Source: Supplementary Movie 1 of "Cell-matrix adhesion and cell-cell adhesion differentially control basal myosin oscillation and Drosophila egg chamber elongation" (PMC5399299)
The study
The authors film the basal side of the follicle cells, the single-layered epithelium around the Drosophila egg chamber, in dissected egg chambers kept alive in culture medium. They ask how cell–matrix and cell–cell adhesion affect non-muscle myosin II (MyoII), its upstream regulators Rho1 and the kinase ROCK, and egg chamber shape, mainly at stages 9 to 10.

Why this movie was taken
It is the wild-type control, for comparison with cells in which adhesion is altered. It shows one representative follicle cell; parts of neighbouring cells may also be in view. ROCK-GFP (green) reports ROCK; MyoII-mCherry (red) reports the myosin regulatory light chain. Three panels, left to right: merge, ROCK alone, MyoII alone (both grey). Confocal images at a basal focal plane, about 1 µm beneath the basal surface. One frame per min, 15 frames, printed clock 0' to 14'. Scale bar 5 µm. The exact stage of this cell is not stated.

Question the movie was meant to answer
Where are the ROCK and MyoII signals at the basal side of an unperturbed follicle cell, and do their intensity or distribution change over time?

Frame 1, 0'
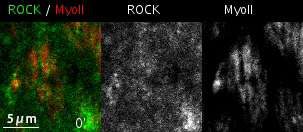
The follicle epithelium wraps the germline and rests its basal side on a basement membrane. Just inside that surface, each cell builds parallel actin bundles, which integrins anchor to the matrix. In other studies, these bundles run around the egg chamber's circumference, and in stages 9 to 10 MyoII on them rises and falls over several minutes, helping to restrain the chamber's width as it grows. Rho1-GTP activates ROCK, which promotes regulatory light chain phosphorylation both directly and by inhibiting myosin phosphatase, so MyoII assembles into filaments and pulls on actin. This control asks how the kinase and motor behave when adhesion is normal.

At 0' the central cell already carries assembled MyoII, arranged in roughly parallel streaks separated by poorer gaps, as expected if the motor decorates stress fibres; actin itself is unlabelled. The streaks are stronger toward one end of the cell, and neighbouring cells hold similar arrays. ROCK is much more diffuse, slightly raised over parts of the central array, with patches near a compact MyoII focus beside it. Its strongest patch lies over a neighbour where MyoII is only modest, so the two levels do not match everywhere. One frame cannot tell whether MyoII is rising or falling, and ROCK-GFP shows where the kinase is, not its activity.

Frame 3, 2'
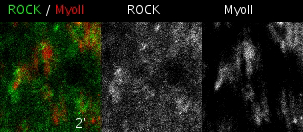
The central cell is remodelling its MyoII array unevenly. Of the two main streaks, one holds most of its MyoII, strongest at 1', while the one beside it loses nearly half by 2'. The middle of the array thins as well, yet MyoII rises by about half at both tips of the array, leaving it in separate patches. Filaments are probably disassembling on some stretches of bundle while others gain them, so control looks local within one cell. A slight tilt or focal shift could contribute, but would not easily explain gains and losses along the same array.

Beside the array, the compact MyoII focus draws out into an oblique streak, and MyoII fills part of the gap toward the central bundles. ROCK there is weaker at 1' and denser at 2', overlapping this streak only partly. In the neighbour beside the array's far end, on the side away from the oblique streak, the strong ROCK patch fades by about half within a minute and is nearly gone by 2', while MyoII there rises slightly rather than falling. ROCK localisation is therefore transient too, but two minutes cannot establish a lag or a cycle.

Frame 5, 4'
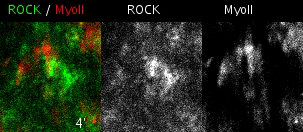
The central cell now gathers ROCK at its basal side. In other follicle cells, Rho1 stays at the basal junctions without pulsing, while ROCK activated there spreads inward and reinforces its own accumulation (PMC5865161); that is probably what is building here, though Rho1 is not labelled. At 3' a ROCK patch appears along the main MyoII streak, on the side away from the oblique streak. By 4' it is much denser, and a second ROCK arm covers the outer flank, an area that was poor in both proteins at 2'. The build-up is local: ROCK fades around the oblique streak, so a general focus shift is unlikely.

MyoII does not yet match this pattern. Its clearest gain is at the tip of the main streak, where it rises by more than half from 2' to 4', starting at 3' without a ROCK build-up there, so not every MyoII gain follows a visible ROCK patch. Where ROCK is densest the response is small: weak MyoII along the flank facing it, and very little under the second arm. There ROCK may be arriving ahead of new motor assembly. The oblique streak keeps its MyoII despite losing ROCK, but the MyoII bridging it to the central bundles thins by 4'.

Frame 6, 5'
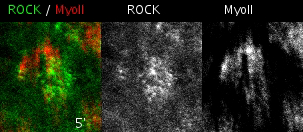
The central cell is now loading MyoII onto bundles where ROCK had gathered a minute earlier, which supports the earlier suggestion that the kinase arrives first. At 5' MyoII broadens from the main streak into the flank that held dense ROCK at 4', roughly doubling there, and strands further along the array strengthen and join up patches that had been separate. Phosphorylated light chain is probably promoting new filament assembly on actin bundles; whether the bundles grow too cannot be seen here, though one study found basal F-actin pulsing with MyoII (PMC4759631). The match is incomplete: the outer edge of the second ROCK arm still has little MyoII, either because loading is later there or because few bundles lie there.

ROCK itself spreads from two compact arms into a wider, grainy domain reaching further along the array, perhaps by diffusing along the cortex, as it can in other follicle cells (PMC5865161). The narrow gap beside the main streak stays poor in MyoII, although ROCK has crept up there to about half the level of the adjacent domain. Beside the array, the oblique streak's MyoII brightens as a small ROCK patch appears at its far end, and the MyoII bridge refills; here no lead is resolved at one frame per minute.

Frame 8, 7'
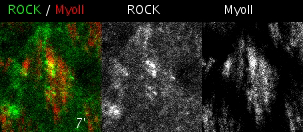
The central cell completes a ROCK pulse, and MyoII fills the area it leaves. ROCK is densest and most continuous at 6', when it reaches further toward the array's far end; MyoII on the flank is already rising in that minute, by more than half. By 7' most of the ROCK domain has dispersed, leaving a compact streak on the main MyoII bundle and a small cluster further along, while MyoII nearly doubles on the flank and fills the outer edge where ROCK had been dense since 4'. This strengthens the case that ROCK leads, by about a minute over most of the array and up to three at its outer edge, so loading there was late rather than absent. In other follicle cells, myosin phosphatase moves onto the MyoII-rich cortex about a minute after MyoII and shuts ROCK off (PMC5865161); that probably clears ROCK here, with filaments lasting longer.

A small focal shift at 7' is possible, since the neighbour beside the array's denser end abruptly loses almost half its MyoII and looks more streaked, but it would not easily explain opposite changes of the two proteins in one cell. The oblique streak's MyoII is brightest at 6', then shrinks at 7' though ROCK appears nearby. A neighbour on that side, past the array's far end, gains a strong ROCK patch as the central domain disperses, so the cells are not pulsing in step.

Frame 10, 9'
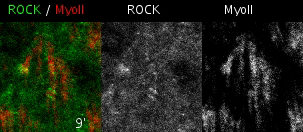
The central cell is now coming down from its MyoII peak, a minute or two after losing most of its ROCK. ROCK on the main bundle thins at 8' and is nearly gone by 9'. MyoII stays strong near the array's denser end at 8' while already thinning further along; by 9' the sheet that filled the former ROCK domain has dimmed and split into separate streaks. With less kinase to oppose it, myosin phosphatase is probably dephosphorylating light chains, so filaments disassemble. Whether the actin bundles stay is not visible here, and reports differ on how much basal F-actin pulses with MyoII (PMC4759631). A small ROCK cluster persists further along, with MyoII still beside it.

Elsewhere MyoII rises, which argues against bleaching or a uniform focus shift. ROCK condenses at the outer end of the oblique streak by 8', when MyoII there is weak; by 9' MyoII has strengthened a little and lengthened toward the array's tip, which fits the ROCK-first order. The neighbour that gained ROCK at 7' carries more MyoII at 8' as its patch fades, but its MyoII had been climbing since about 4', before that patch formed, so it does not show a clean ROCK lead. Both sites are out of step with the central array.

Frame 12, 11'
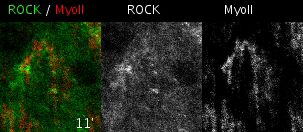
The central cell keeps unloading MyoII from its basal bundles. The flank still holds a broad MyoII domain at 10', but by 11' it is faint and the main bundle has thinned to a narrow strand. Decline thus continues for about four minutes after the ROCK domain dispersed, and brings MyoII on the central array back to its level at 2', consistent with phosphatase outpacing the remaining kinase. The small ROCK cluster further along persists, yet MyoII beside it thins. This limits the ROCK-first rule: a local patch does not guarantee more motor, perhaps because it is too small or not fully active.

At the oblique streak, ROCK dips at 10', then becomes denser at 11' and spreads both away from the array and inward, into the space toward the central bundles. MyoII shortens to a compact focus at 10', then by 11' reconnects with the array's brightening tip and extends a thin strand from its outer end. Both proteins rise within the same minute, so no lead is resolved. In the neighbour beside the array's denser end, ROCK rises while MyoII does not. MyoII looks finer at 11', so a slight focal shift may exaggerate the thinning.

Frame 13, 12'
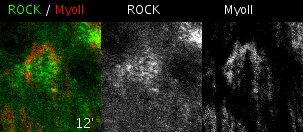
The central cell starts a second broad ROCK pulse while MyoII from the first is still low on the outer flank. A grainy ROCK domain now extends inward from the oblique streak, where ROCK was already dense at 11'. Within a minute it fills much of the space up to the main bundle, including the narrow MyoII-poor gap, and reaches onto the bundle itself. The first pulse arose on the main bundle and flank, so the entry site differs. In other follicle cells, Rho1 stays steadily active at junctions while ROCK pulses start there and move inward (PMC5865161); the spread here fits that, but no membrane marker shows where the cell's edge lies.

MyoII responds unevenly. On the limb of the arch toward the oblique streak it rises by half to double in the same minute as ROCK, and the arch becomes smoother and more continuous, so no lead is resolved there. The core of the ROCK domain stays nearly empty of motor and the outer flank still dims slightly, which leaves room for later loading there. In the neighbour beside the array's denser end, the ROCK rise seen at 11' becomes a surge, with only modest MyoII change. ROCK stays low between these two sites, which argues against a simple focal shift.

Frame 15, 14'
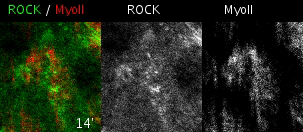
The central cell completes a second ROCK pulse and reloads MyoII, broadly repeating the ROCK-first order. By 13' the ROCK domain has moved on from the oblique side and condensed into a dense patch along the inner side of the main bundle, with a trail toward the array's far end. By 14' that patch has mostly dispersed. MyoII on the outer flank rises by about half at 13' and reaches nearly double its 12' level at 14', forming a broad sheet weaker than the one at 7', and the bundle's far strand strengthens. ROCK over the array peaks at about 6' and 13', seven minutes apart, and MyoII is broad a minute after each. One interval cannot establish a period, but it is close to the 6.6 min reported for control follicle cells (PMC4759631).

The spatial match is loose. MyoII loads mainly beside the densest ROCK, on a flank where ROCK rises only modestly at 13', and the narrow gap stays motor-poor, probably because it has few actin bundles. The persistent ROCK cluster remains and brightens, now with MyoII rising beside it. The oblique streak broadens its MyoII as the arch becomes less continuous. In the neighbour beside the array's denser end, ROCK falls while MyoII rises slightly, arguing against simple focal drift.

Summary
The follicle cell holds MyoII on parallel basal arrays, probably actin stress fibres, and loads and unloads it over minutes as ROCK comes and goes. At 0' the central cell carries streaked MyoII and mostly diffuse ROCK. By 2' much of the array has thinned while its tips gain MyoII. ROCK gathers from 3', is dense at 4' and peaks at 6' at about twice its 2' level. MyoII rises at the tip from 3', loads on the flank from 5' and fills the former ROCK domain at 7', when most ROCK has dispersed. MyoII on the central array more than doubles from 2' to 7' and is back down by 11'. ROCK builds at the oblique streak at 11', spreads inward at 12' and condenses on the main bundle at 13'; MyoII forms a broad but weaker sheet at 14'. ROCK probably promotes filament assembly by phosphorylating the light chain, and filaments outlast ROCK until phosphatase prevails. In other follicle cells, junctional Rho1 does not pulse; ROCK spreads inward, amplifies itself and is shut off by phosphatase arriving after MyoII (PMC5865161). Rho1, phosphatase, phosphorylation, actin and tension were not imaged here. Neighbouring cells change out of step with the central array.

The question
The movie answers this clearly for one cell, and only partly for wild type in general. MyoII lies mainly on parallel basal streaks that widen into a sheet when it is high; ROCK alternates between diffuse signal and transient patches on or beside them. Both change in intensity and distribution: ROCK is dense from 4' to 6', and again at 12' to 13'; MyoII is broad at 7', sparse at 11' and broad again at 14'. Over the central array the two signals match best with ROCK leading by one to two minutes, and by up to three at the outer edge. This agrees with the lead of about 1 min reported elsewhere (PMC5865161). At the oblique streak, the array's tip and the arch, no consistent lead appears. Opposite changes within the same frames argue against simple focal drift, although a small shift at 7' or 11' remains possible. The two ROCK peaks are seven minutes apart; two pulses cannot establish a period, and the second MyoII decline is not recorded.

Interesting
1. MyoII often loads beside the densest ROCK: at 12' to 13' ROCK enters the motor-poor gap, yet at 14' MyoII fills the outer flank, where ROCK rose only modestly. Actin supply may determine where a broader signal takes effect. Confidence is moderate. Imaging actin, ROCK and MyoII together, at faster intervals, would test this.

2. A small ROCK cluster stays at roughly the same place on the array from 7' to 14', while MyoII beside it thins by 11' and recovers with the second pulse. It may be an anchored or inactive ROCK pool, perhaps at an integrin site. Persistence is fairly certain, its nature a guess. Co-imaging integrin or talin, with photobleaching of ROCK-GFP, would test it.

3. The second ROCK pulse appears at the oblique streak at 11', crosses the gap at 12' and is densest on the main bundle at 13', a few micrometres in two minutes. It may be a ROCK flow from the cell edge, and its unbroken passage suggests that the streak belongs to the same cell, even though at 9' the streak gained some MyoII while the central array lost it. The sequence is fairly certain; the flow and cell ownership are not. A membrane or Rho1 marker at faster intervals, then local optogenetic Rho1 activation, would test this.

